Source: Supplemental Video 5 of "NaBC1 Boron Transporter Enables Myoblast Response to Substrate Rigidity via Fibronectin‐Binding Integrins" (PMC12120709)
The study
The authors culture mouse C2C12 myoblasts on polyacrylamide hydrogels of three stiffnesses (soft 0.5 kPa, medium 9 kPa, rigid 35 kPa) coated with an adhesion protein, with or without soluble boron (borax, 0.59 or 1.47 mM), and test how stiffness and boron affect cell behaviour.

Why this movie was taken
It belongs to a set of nine live recordings used to measure actin flow at the cell edge with kymographs. The cell expresses LifeAct, a fluorescent label for filamentous actin, shown in grey (brighter means more labelled actin). Single panel, confocal microscope, 40x oil objective, one frame every 2 s for about 4 min; printed clock 00m00s to 03m58s. Scale bar 20 µm. The caption does not give the condition. Nine videos would fit three stiffnesses by three boron levels, which might make this one medium gel with 0.59 mM boron on fibronectin, but this is unconfirmed.

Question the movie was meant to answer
How does the actin network move, if at all, particularly near the cell edge, and at what speed?

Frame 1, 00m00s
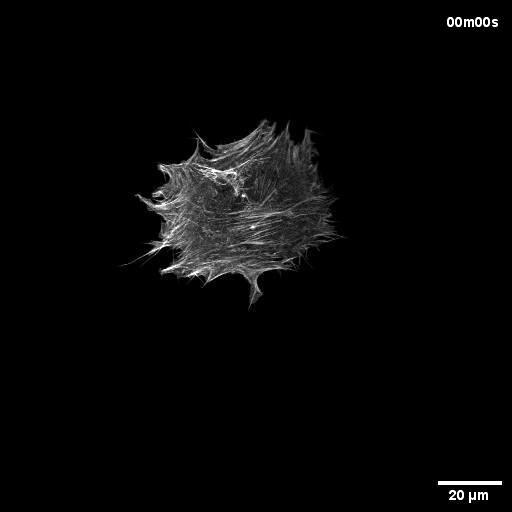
This myoblast has spread to roughly 60 µm across and appears to be pulling on its gel through many anchored points. Its edge curves inward between pointed corners where LifeAct-labelled bundles converge, the shape expected when contractile actin is held at discrete adhesions. Parallel stress fibres cross the lower half of the cell, and thicker bundles arch along the upper margin. A bright tangle of filaments borders a dimmer central area that may lie over or under the nucleus, though nothing here labels it. Thin spikes and a narrow protrusion below suggest either exploratory extension or retraction that left attached tips; one frame cannot separate these.

In spreading cells generally, actin polymerises against the edge membrane, while that push and myosin II pulling drive the network inward as retrograde flow. Integrins bound to the matrix engage this flow through talin and vinculin, a molecular clutch that slows actin and transmits force to the substrate. Gel stiffness alters how quickly that link loads, and the study asks whether boron, acting through NaBC1, also alters it. The measurement is therefore inward actin speed near the edge. Abundant stress fibres suggest good engagement, but adhesions, myosin and force are not imaged, and flow cannot yet be judged.

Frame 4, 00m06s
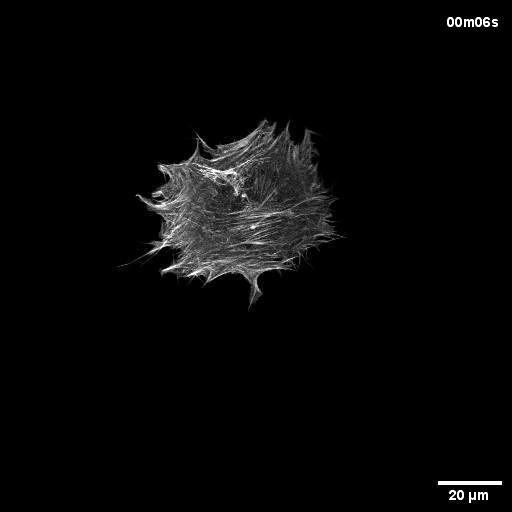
The myoblast holds its actin architecture essentially still over these 6 s. The stress fibres, the arched upper bundles, the tangle beside the dim central area and the pointed corners all keep their places, as expected if contractile bundles are anchored at both ends and tension is balanced.

This does not mean flow is absent. At about 1 µm/min, a speed common in other adherent cells, actin would move only 0.1 µm in this time, too little to see. Coherent flow of several µm/min in the prominent bundles would probably have shown, so that is less likely, but finer edge actin remains unresolved.

The one candidate change is the long spike at the lower left, whose faint tip is detectable roughly 1-2 µm farther out. Filopodial polymerisation could do this: in U2OS cells, filopodial tips carrying myosin X elongate at a median of about 7-10 µm/min and sometimes much faster [PMC11527427]. But the tip lies at the limit of detection, so a thin, existing tip becoming visible is at least as plausible. The lower protrusion neither advances nor withdraws, leaving its origin open.

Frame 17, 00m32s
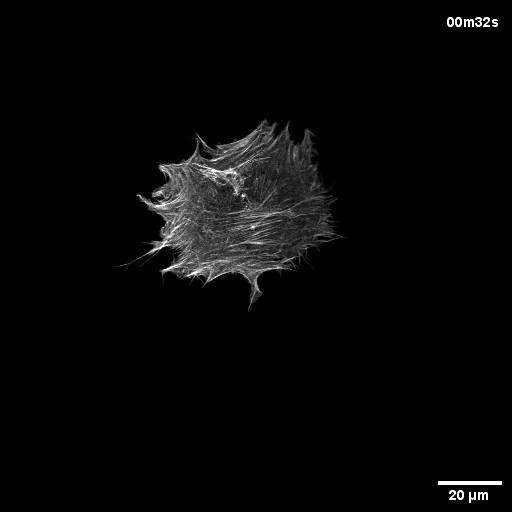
The myoblast still holds its stress-fibre scaffold in place, and 26 s is long enough for that to mean something. Coherent flow at 1 µm/min would have carried bundles about 0.4 µm, yet the arched upper bundles, the parallel lower fibres and the bright spot among them show no clear shift. Their coherent movement is therefore slower than that, consistent with tension balanced between firm anchorages.

The margin is where actin turns over. At the lower-left corner a short stub grows into a filopodium: its well-labelled part gains about 1 µm in the first 15 s, and a fainter tip is detectable some 2 µm beyond by 00m32s, probably by polymerisation at the tip. At the upper-right corner another filopodium pivots toward the cell flank and loses reach, as a free or weakly attached one might. Between the left-hand spikes, a thin edge strand rounds into a small lobe, perhaps a ruffle. The two left-hand corners slip inward by only about 0.15 µm, a first sign that this side may be giving way slightly.

The long lower-left spike ends with about the same reach, which weakens the idea that it was growing rapidly. The lower protrusion also stays put.

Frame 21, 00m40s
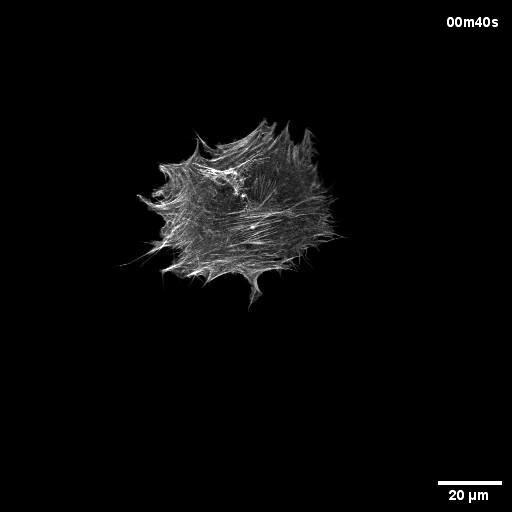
The myoblast keeps its scaffold under what looks like steady, balanced tension: the arched upper bundles, lower stress fibres, pointed corners and lower protrusion do not visibly shift over these 8 s. That adds little to the earlier speed limit, because flow at 1 µm/min would move actin only about 0.1 µm. The new lower-left filopodium keeps its reach.

The visible change is in clarity. A fan of fine, nearly parallel filaments beside the bright tangle becomes a little more distinct, but most of the cell brightens with it while the left margin dims. Opposite changes on two sides of one cell within seconds point to a slightly shifted optical section rather than to assembly of filaments in the fan. The filaments could be thin cap fibres over the nucleus or basal filaments beneath it; without a nuclear or depth marker, either fits.

The long spike's faint tip comes and goes without steady shortening or growth, so its apparent reach is not reliable evidence of polymerisation.

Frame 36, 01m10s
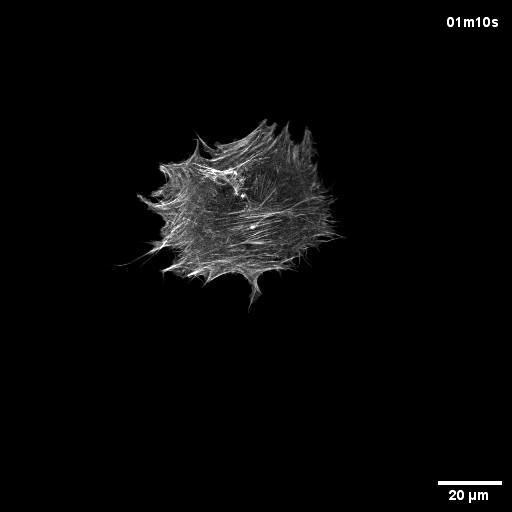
The myoblast keeps its contractile bundles locked in place for another 30 s, while its left margin gives way slowly. Flow at 1 µm/min would have carried actin 0.5 µm. The arched upper bundles lie across the expected inward path, so their failure to shift is the best evidence here, and it suggests they move well below 0.4 µm/min. They behave more like bundles anchored at their ends than like transverse arcs swept inward by flow, though the adhesions are unseen. The radial bundles at the left margin say less, because actin could slide or turn over along their length without moving their outline.

The two left-hand corners each recede about 0.15 µm, or 0.3 µm/min, probably as tension outpulls their grip or as their adhesions slide. Free extensions are less stable still: the filopodium at the upper-right corner, already leaning on the cell flank, is nearly gone by 01m10s, and one on the lower edge weakens.

The long spike's faint tip reappears about 1-2 µm farther out within the first few seconds, then gains little, which fits a tip entering view better than steady polymerisation.

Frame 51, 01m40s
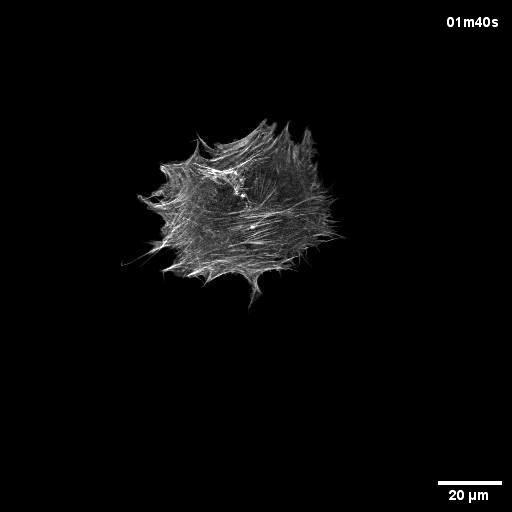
The myoblast's main scaffold stays anchored while actin at its left margin moves inward. From about 01m18s a thin LifeAct-labelled strand stretches from the blunt lobe at the left edge to the neighbouring finger-like projection, and its foot slides along that finger toward the cell by about 1.3 µm in 20 s, near 4 µm/min. A cable or membrane fold shortening under tension would do this, although rearward pull on the finger's actin could also carry it. The left-hand corners recede a further 0.14 µm or so, about 0.3 µm/min.

Free extensions withdraw as well. The lower-edge filopodium is lost by about 01m26s, and the long lower-left spike loses roughly 2.5 µm of reach within 22 s, half of it in the first few seconds, leaving a small hook. That pace, about 7 µm/min, matches retracting filopodial tips in U2OS cells [PMC11527427], but the hook means that bending of a flexible tip contributes.

The arched bundles and lower stress fibres do not follow. At 1 µm/min they would have moved about 1 µm since 00m40s, so any coherent drift is probably below 0.3 µm/min.

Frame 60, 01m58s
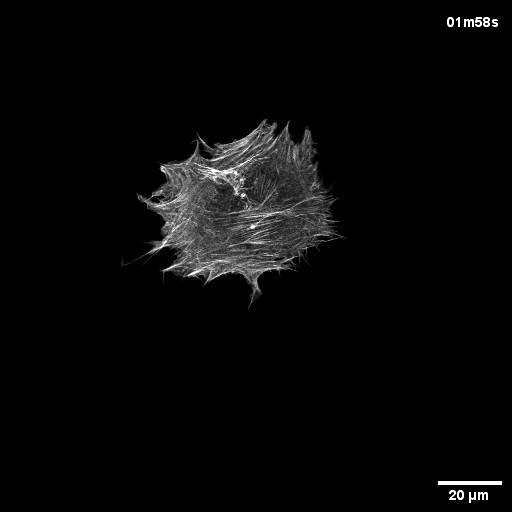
The myoblast still carries its tension on a fixed scaffold, and the inward movement at its left margin slows. The thin strand between the left-hand lobe and finger travels only about 0.3 µm more in these 18 s, roughly 1 µm/min, as expected if its pull is nearing balance with the attachments at its ends. The left corners recede by less than 0.1 µm.

The suspected spike withdrawal does not continue. The long lower-left spike keeps nearly the same reach while its small hook becomes less distinct, so the earlier loss was either a brief retraction that stalled or a flexible tip bending.

The arched bundles, lower stress fibres and lower protrusion hold their places. Since 00m40s, flow at 1 µm/min would have moved them about 1.3 µm, so coherent drift is probably below about 0.25 µm/min.

Beside the tangle, fine meshwork looks clearer within the first several seconds, but the arched bundles and right side brighten at the same time and the left margin dims. A slightly shifted optical section therefore explains it better than rapid local assembly.

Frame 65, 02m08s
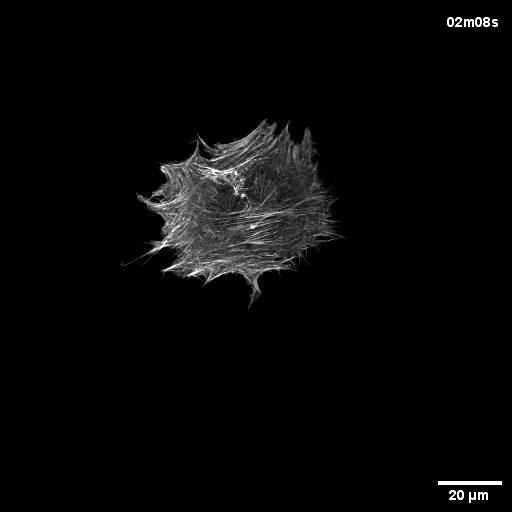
The myoblast's anchored scaffold shows no net movement over these 10 s. The arched bundles, lower stress fibres and lower protrusion all hold, which adds little to the drift limit because flow at 1 µm/min would move actin less than 0.2 µm. The thin strand at the left margin also barely moves.

The lower-left corner filopodium shortens abruptly by about 1 µm, although the left margin around it gains signal, so loss of focus alone is an unlikely cause and retraction or a swing is more probable.

The long lower-left spike shows the opposite of turnover. Its outer shaft, faint and broken before, now appears as a continuous LifeAct-labelled line ending in the small hook, while its reach stays the same. Over the same seconds the left margin brightens while the bright spot among the stress fibres, the tangle and the right side dim in place. A shifted optical section that favours the left margin explains these together, so an already formed actin core has come into view, which further weakens the earlier reading of the spike as withdrawing.

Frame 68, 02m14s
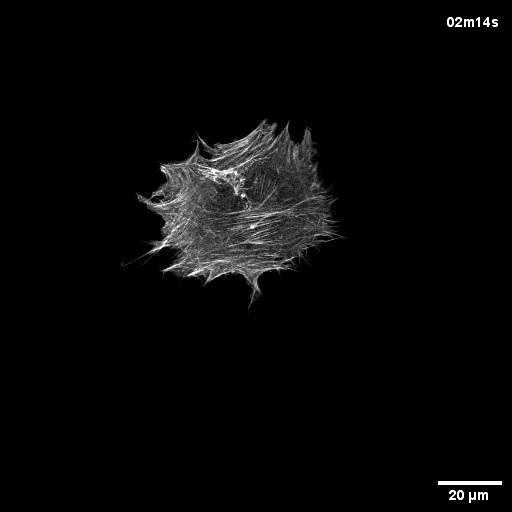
The myoblast's tension-bearing scaffold stays in place for another 6 s: the arched bundles, lower stress fibres, edge corners and lower protrusion do not visibly shift, and the long lower-left spike keeps its reach and hook. Flow at 1 µm/min would have moved actin only about 0.1 µm, so the earlier drift limit stands unchanged.

The interior shows only changes in clarity. The bright spot among the stress fibres and the one at the tangle's lower end regain signal where they were, and a short curved strand below the tangle sharpens. The whole interior and right side brighten together while the left margin loses what it had just gained, so the recent dimming was a passing shift of the optical section rather than a loss of actin. Rapid filament exchange within fixed structures would be invisible with LifeAct, which shows the amount of labelled actin rather than its turnover.

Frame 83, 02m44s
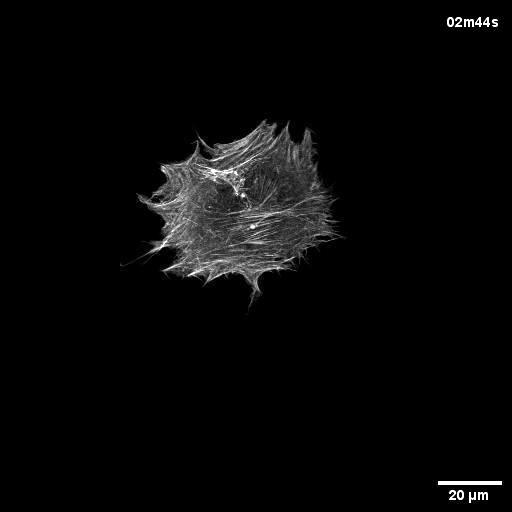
The myoblast keeps its load-bearing bundles fixed while its left margin still gives way and its interior changes in place. The arched bundles and lower stress fibres overlie their earlier positions. Since 00m40s, flow at 1 µm/min would have carried them about 2 µm, so coherent drift is now probably below 0.2 µm/min. The lower-left corner recedes another 0.15 µm or so, about 0.3 µm/min, the upper one a little less, and a thin filopodium shows again at the upper-right corner.

The area beside the tangle becomes only a few per cent dimmer relative to the rest of the cell, but a few small LifeAct-positive spots appear along its lower border by about 02m40s. The bright spot among the stress fibres becomes rounder and somewhat larger without moving along them. A slowly shifting plane through an uneven cortex could explain part of this; small actin patches assembling locally could look the same.

The long lower-left spike keeps its reach to within about half a micrometre while its hook flattens, which again suggests a flexible tip bending rather than sustained growth or withdrawal.

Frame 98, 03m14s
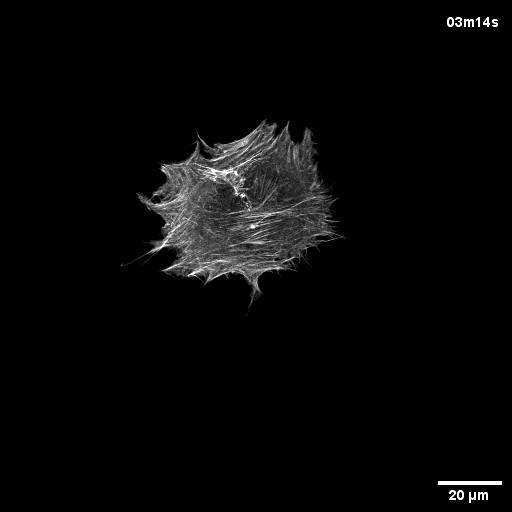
The myoblast's anchored bundles hold for another 30 s, with the arched bundles, lower stress fibres and the base of the lower protrusion in place. Since 00m40s, flow at 1 µm/min would have moved them about 2.6 µm, so this supports the limit of roughly 0.2 µm/min. The left corners recede by less than 0.1 µm, slower than before, and the thin strand at the left margin has almost stopped.

The interior offers the best hint of local remodelling. The short curved strand below the tangle brightens into a beaded chain by about 03m00s and persists, and its peak signal rises by more than a tenth while the fan and the cell as a whole gain only a few per cent. A general focus change therefore explains it less well. Actin may be gathering into small patches, perhaps on membrane compartments, but independent movement of uneven cortex remains possible. The adjacent dim area hardly changes.

The long lower-left spike keeps its reach to within about half a micrometre as its outer shaft fades and its tip becomes a dot, while the rest of the left margin also dims. That favours bending or drift out of the optical section over growth or withdrawal.

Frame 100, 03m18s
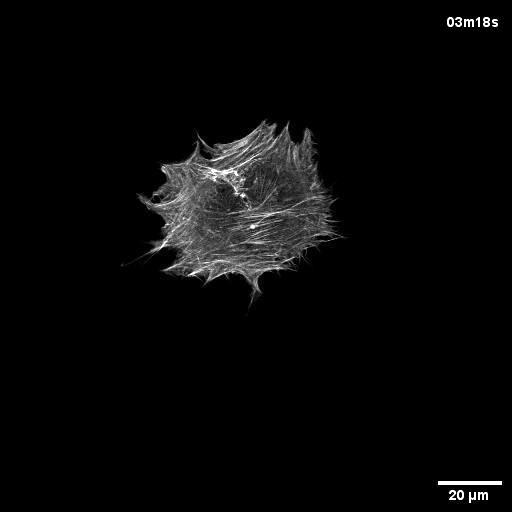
The myoblast's anchored scaffold shows no displacement over these 4 s: the arched bundles, lower stress fibres, edge corners and lower protrusion all hold. That is uninformative about speed, since flow at 1 µm/min would move actin less than half a pixel, so the drift limit of roughly 0.2 µm/min rests on the longer intervals.

The beaded chain below the tangle keeps its position and form, so it is at least not a momentary flicker, though this cannot separate actin patches from a fold of cortex held in the optical section. Within the fan of fine filaments, a small LifeAct-positive spot becomes slightly clearer while the filaments stay where they were. It could be a little actin gathering locally, but a slight shift in the cortex or focus is at least as likely. The long lower-left spike keeps its reach, with no sign of growth or withdrawal.

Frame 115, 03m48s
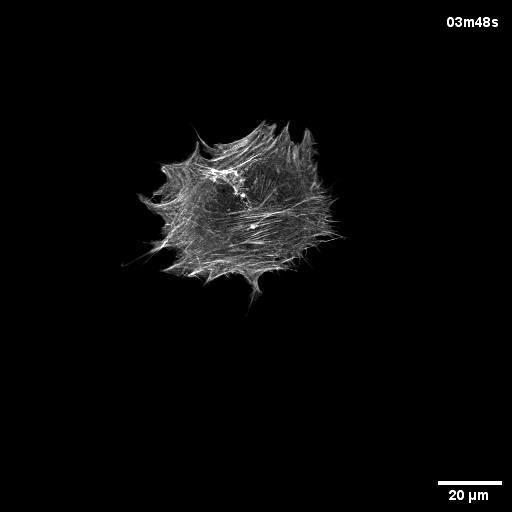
The myoblast's anchored scaffold still resists net movement: the arched bundles, lower stress fibres and the base of the lower protrusion overlie their earlier positions. Since 00m40s, flow at 1 µm/min would have carried them about 3.1 µm, so coherent drift is probably below 0.15 µm/min.

The margin shows more activity than the scaffold. The lower-left corner recedes a further 0.13 µm and its filopodium is lost by about 03m30s, while the upper left corner has nearly stopped. The thin strand that had swept inward across the small gap at the left edge stays in place but fades, and the gap looks more open. The strand may be thinning, or moving out of the optical section as the left margin dims. The thin spike at the upper left reaches about 1 µm farther, with a faint tip detectable slightly beyond that from about 03m40s, possibly by tip polymerisation, though a faint tip entering view would look similar.

The beaded chain below the tangle remains. Its persistence suggests a lasting structure, but does not distinguish actin patches from folded cortex.

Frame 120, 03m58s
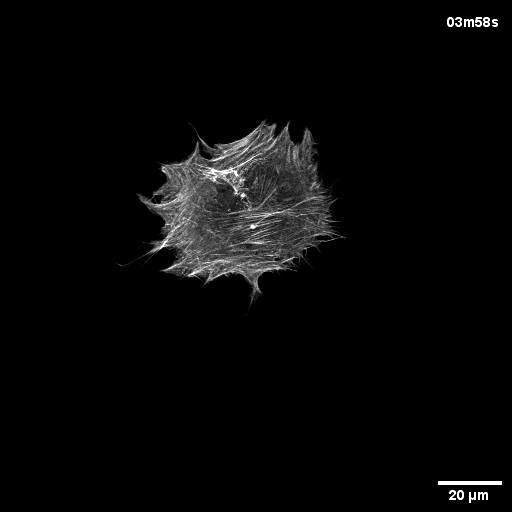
The myoblast ends the recording with its contractile scaffold still anchored and only its thinnest extensions changing. The long lower-left spike reaches about 0.6-1 µm farther, mostly in the first 6 s, as its tip dot becomes a hook again, while the faint tip of the upper-left spike gains at most about 1 µm. A gain of 6-10 µm/min is within the range of filopodial tips in U2OS cells [PMC11527427], so polymerisation is possible. But the long spike's change comes with an unfolding hook, and both tips lie at the limit of detection, so flexible tips turning into the optical section fit at least as well.

The arched bundles, stress fibres, the base of the lower protrusion and the beaded chain stay put. Since 00m40s, flow at 1 µm/min would have carried the bundles about 3.3 µm, whereas they have moved less than about 0.2 µm, a drift near or below 0.05 µm/min. Firm coupling to the gel would explain this, but so would slow flow from weak contraction or little edge polymerisation. Against that fixed background the two left-hand corners have receded 0.8-1 µm since the start, so this side of the cell has yielded slightly. One cell of unconfirmed condition cannot show an effect of stiffness or boron.

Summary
This myoblast appears to hold a contractile actin scaffold under balanced tension between many anchored points. In adherent cells generally, edge polymerisation and myosin II pulling drive actin inward, while integrin-linked adhesions resist that flow and pass force to the matrix. Only LifeAct-labelled actin is visible here, so anchorage and tension are inferred from the concave edges and pointed corners.

From 00m00s to 03m58s the arched upper bundles and lower stress fibres keep their places, and the cell neither spreads nor moves away. Activity is at the margin. The two left-hand corners recede 0.8-1 µm in all, at about 0.3 µm/min during the first two minutes. A filopodium at the lower-left corner grows in the first 30 s, shortens near 02m08s and is gone by 03m30s, while others at the upper-right corner and lower edge are lost by about 01m10s and 01m26s; the upper-right one shows again later. From about 01m18s a thin strand at the left edge sweeps inward and then stops. The long lower-left spike changes reach by about 2 µm and bends. In the interior, a beaded chain is distinct by about 03m00s and persists. The left margin and outer lower protrusion slowly dim while the upper and right parts brighten. These opposite changes track each other closely from second to second as well, so a shifting optical section is the likelier cause than redistribution of actin.

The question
The prominent actin bundles show no coherent inward flow. They shift less than about 0.2 µm in nearly 4 min, a drift near or below 0.05 µm/min, where flow at 1 µm/min would have carried them almost 4 µm. Fluctuations of the meshwork 2-5 µm inside the edge also show no coherent inward flow near 1 µm/min, but flow carried by very weak texture, or confined to the outermost 2 µm, could escape notice. Radial bundles are less informative, because actin could slide along them unseen. Clear inward movement is local: the left-edge strand, at about 4 µm/min for 20 s and then 1 µm/min or less, and the left corners, at 0.2-0.3 µm/min. The first is a single sweeping strand and the second is edge retraction, so neither measures steady retrograde flow. Slow bundles fit strong adhesion coupling, but also weak contraction or little polymerisation. One cell of unconfirmed condition shows no effect of stiffness or boron.

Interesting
1. *Left-edge strand.* A thin LifeAct-labelled strand bridges a lobe and a finger-like projection, sweeps about 2 µm inward and decelerates to a stop. A contractile edge cable reaching force balance, or a folding ruffle, would do this. Confidence is high for the movement and low for the cause. Imaging membrane and myosin II, with blebbistatin, would separate these.

2. *Yielding left side on a fixed scaffold.* The left corners recede while the bundles stay put, and their position does not follow the rapid focus changes, so retraction is probably real. Confidence is moderate. Paxillin and gel-bead displacement would show whether adhesions slide, detach or let the gel recoil.

3. *Beaded chain and enlarging spot.* The chain below the tangle brightens more than its surroundings, and a bright spot among the stress fibres becomes rounder and larger from about 02m20s without moving. Actin may be gathering at contractile nodes or on endocytic membrane. Confidence is low, since focus may contribute. Fast z-stacks with α-actinin, endosomal markers and Arp2/3 inhibition would test it.

